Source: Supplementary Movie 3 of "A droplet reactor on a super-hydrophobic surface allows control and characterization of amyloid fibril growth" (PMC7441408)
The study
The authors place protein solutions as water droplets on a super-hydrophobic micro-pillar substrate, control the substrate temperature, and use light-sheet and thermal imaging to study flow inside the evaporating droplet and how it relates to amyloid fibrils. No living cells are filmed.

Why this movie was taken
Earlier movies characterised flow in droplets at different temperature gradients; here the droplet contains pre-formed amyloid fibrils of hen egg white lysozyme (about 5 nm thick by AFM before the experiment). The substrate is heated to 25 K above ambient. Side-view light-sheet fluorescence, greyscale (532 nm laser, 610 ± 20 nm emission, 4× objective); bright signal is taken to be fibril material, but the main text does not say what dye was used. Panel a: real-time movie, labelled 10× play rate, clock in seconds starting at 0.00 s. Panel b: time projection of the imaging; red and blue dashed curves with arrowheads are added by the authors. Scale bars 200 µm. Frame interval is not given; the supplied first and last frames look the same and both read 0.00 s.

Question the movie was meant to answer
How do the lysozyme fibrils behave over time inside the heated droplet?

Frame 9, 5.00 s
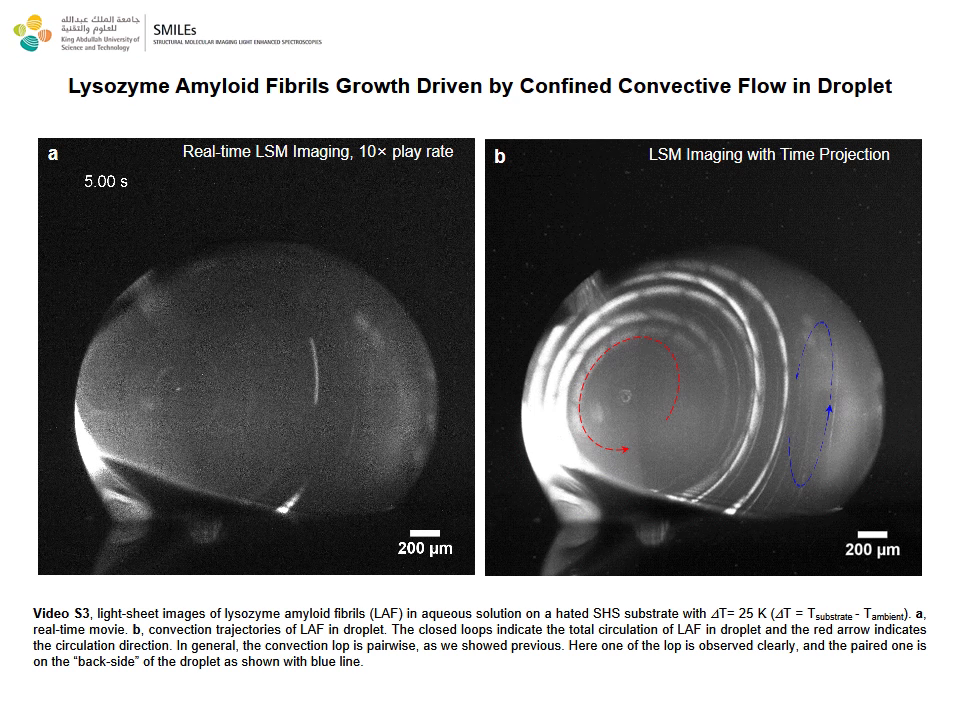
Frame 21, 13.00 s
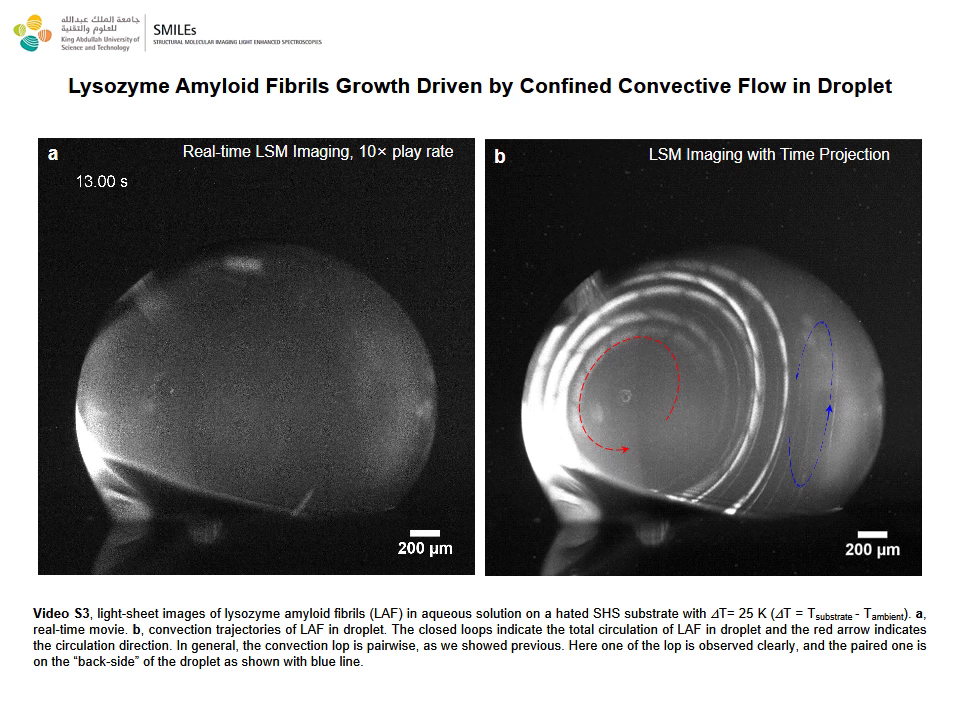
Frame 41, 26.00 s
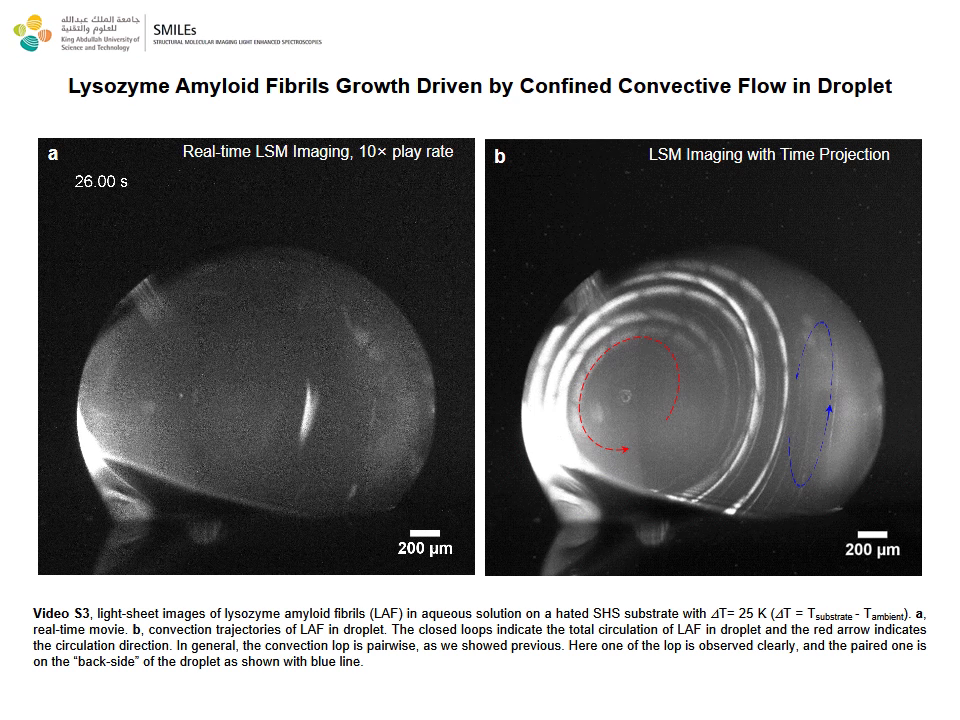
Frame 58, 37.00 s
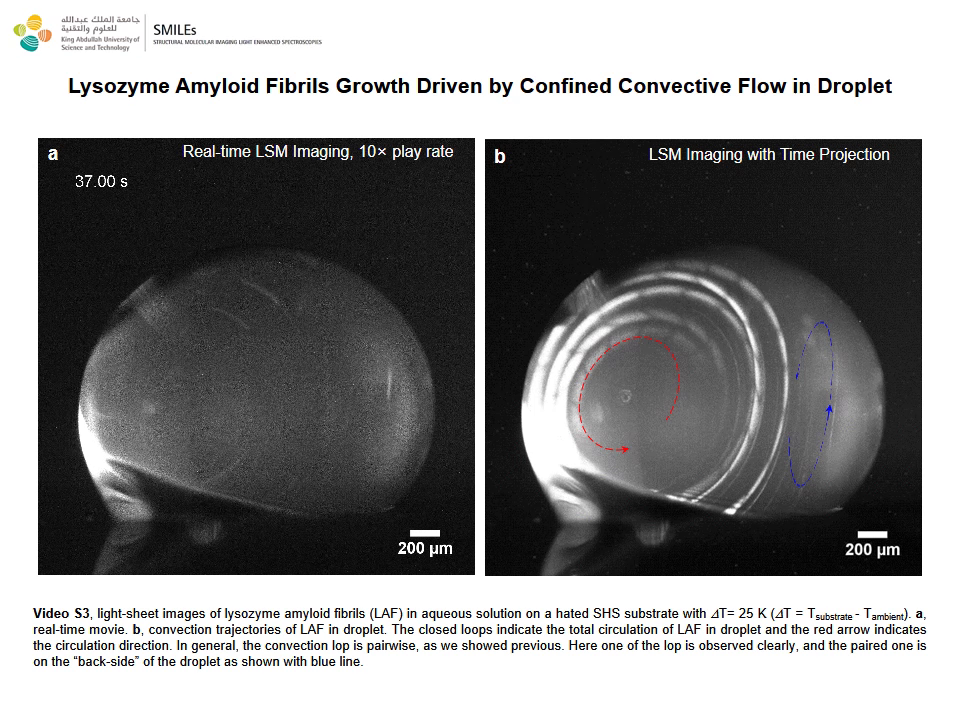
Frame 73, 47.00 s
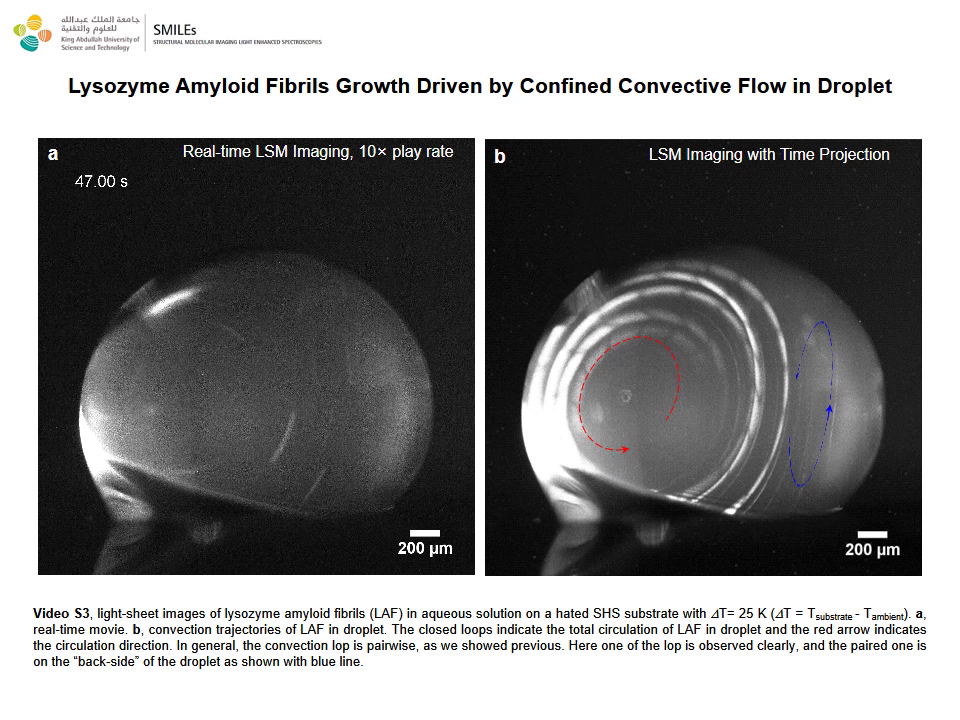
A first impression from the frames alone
Circulation appears to lose about half its speed in 99 s while the droplet narrows by only about 7%. Sharp thin streaks are nearly end to end from one second to the next, so their length serves as a speed gauge. On broadly similar parts of the ascending limb it falls from about 0.43 mm at 5 s and 0.4 mm at 34 s, to about 0.32-0.34 mm at 48-54 s, 0.27 mm at 79 s and 0.24 mm at 97 s. My rough estimate for buoyancy (speed varying as about size squared) is that 7% shrinkage removes only about 15% of the speed. A larger fall would need another brake: protein or fibrils stiffening the free surface, rising viscosity, a decaying start-up transient, or a smaller internal temperature difference. If the protein is the brake, the flow thought to drive assembly would be limited by its own cargo. Different radii or depths could produce part of the trend.

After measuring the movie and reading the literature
Flow in one drying protein droplet slows moderately
In one heated, shrinking droplet of amyloid fibrils the swirling flow slows by roughly a quarter in 99 s rather than by half, and since shrinkage should cause about half of that, a brake by the protein is possible but untested.

No control in this paper can test the cause. There is one droplet, no protein-free run of this length, and no temperature record during the movie. What follows is a measurement, not a mechanism.

Bright lysozyme aggregates ride a large roll inside a heated, evaporating drop. The first reader proposed that the roll loses about half its speed while the drop narrows by 7%. The narrowing is right (7.2%), and streak length is a fair speed gauge: for sharp streaks the step per second matches length (median 0.99). The absolute speeds and the halving are overstated. In the reader's zone I found six tracks: the three up to 48 s move 55, 54 and 50 px/s, the three from 54 s 45, 39 and 41. The extreme pair, 0.325 against 0.20 mm/s, rests on a single early step.

Using all 21 sharp tracks and matching scaled radius, late speed is 0.74 of early speed (0.65 to 0.85, resampling tracks; no permutation of 2000 as low). Several measurements weaken this. Without radius there is no clear trend. Dropping both ends of the record lets the interval touch no change. A large blurred aggregate is not monotonic, and moves more slowly than a sharp streak at the same radius, so depth matters.

A second gauge is rotation of specks in the vortex core. All seven windows centred 6-54 s lie at 41-49 degrees per second; four of four usable later windows lie at 33-36, and one window was empty. Narrow bands matched in radius fall gradually from about 50 to 34. These are few specks, not many independent ones. Planted specks were recovered correctly.

Established scaling for slow buoyant flow would give 0.85 for speed and about 0.92 for rotation. The outer limb falls about that much; the inner limb and core fall more. A smaller internal temperature difference, thicker protein solution, a surface film or a change of lit depth could fill the gap. A uniform rise in viscosity fits poorly, because mid radii slow less. A start-up transient is unlikely, as the supplement calls the thermal profile steady after 10 s.

The paper calls the flow steady and shows this movie only to 25 s. The nearest opened paper, PMC7918038, reports lasting rolls in bead drops without a slowing; PMC11858762 reports buoyancy weakening as drops thin.

Judgement: a moderate slowing is likely real in this droplet and mostly ordinary. A protein brake is allowed, not supported.

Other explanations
1) Sampling of depth and of few objects makes most of the apparent trend (about 0.25). FOR: 21 tracks, 6 in the key zone; blurred and sharp objects at the same radius differ by about 30% (39 px/s at 26.5 s versus 54 at 34.5 s); largest aggregate not monotonic. AGAINST: core bands matched in radius fall steadily. Rotation can still vary with depth along the vortex.
2) Protein brake, bulk thickening or surface film (about 0.2). FOR: about 1.27-fold concentration by water loss (my estimate), stock 10 mg/ml HEWL, excess over size scaling. AGAINST: loaded concentration not stated in the text read; slowing not uniform with radius, unlike a uniform viscosity rise; a film should have formed before filming; no surface velocity; no control.
3) Start-up transient (about 0.05). AGAINST: thermal profile called steady after 10 s; the drop is 1.8 mm wide versus 2.25 mm for the 6 uL model drop, so may be minutes old (inference; time since deposition unknown).
4) Vortex turning relative to camera (about 0.05). Movie 2 shows such swings. A rotation period is insensitive to it, and the projected roll stays in place, but it would shift which depth is lit.

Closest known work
PMC7918038 (opened), nearest: bead PIV in unheated superhydrophobic water drops, vortex up to 0.15-0.16 mm/s lasting while contact angle stays high; cites Pradhan et al. for buoyancy-led flow altered by surface impurities. Same platform and speed scale. Differs: no heating, no protein, no slowing reported in passages read.
PMC11858762 (opened): nanofluid drops on a heated substrate; buoyancy weakens as height falls. Same principle; differs in ethanol, pinned drop, no protein.
PMC9934013 and PMC7067816 (not opened, abstract openings only).
LEFT AS NEW: only a rough rate of slowing in one heated lysozyme-fibril droplet.

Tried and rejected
Time-only limb trend: not significant. Large aggregate as gauge: spirals inward and identity between passes unproven. Free-centre mid-radius rotation: unstable. Bead Movie 2 rotation and edge tracking: failed. Claim that the fall happens mostly at 50-65 s: withdrawn, because radius-matched bands show a gradual fall. Claim that the vortex centre keeps its scaled position to the end: withdrawn, since the late centre is poorly fixed.

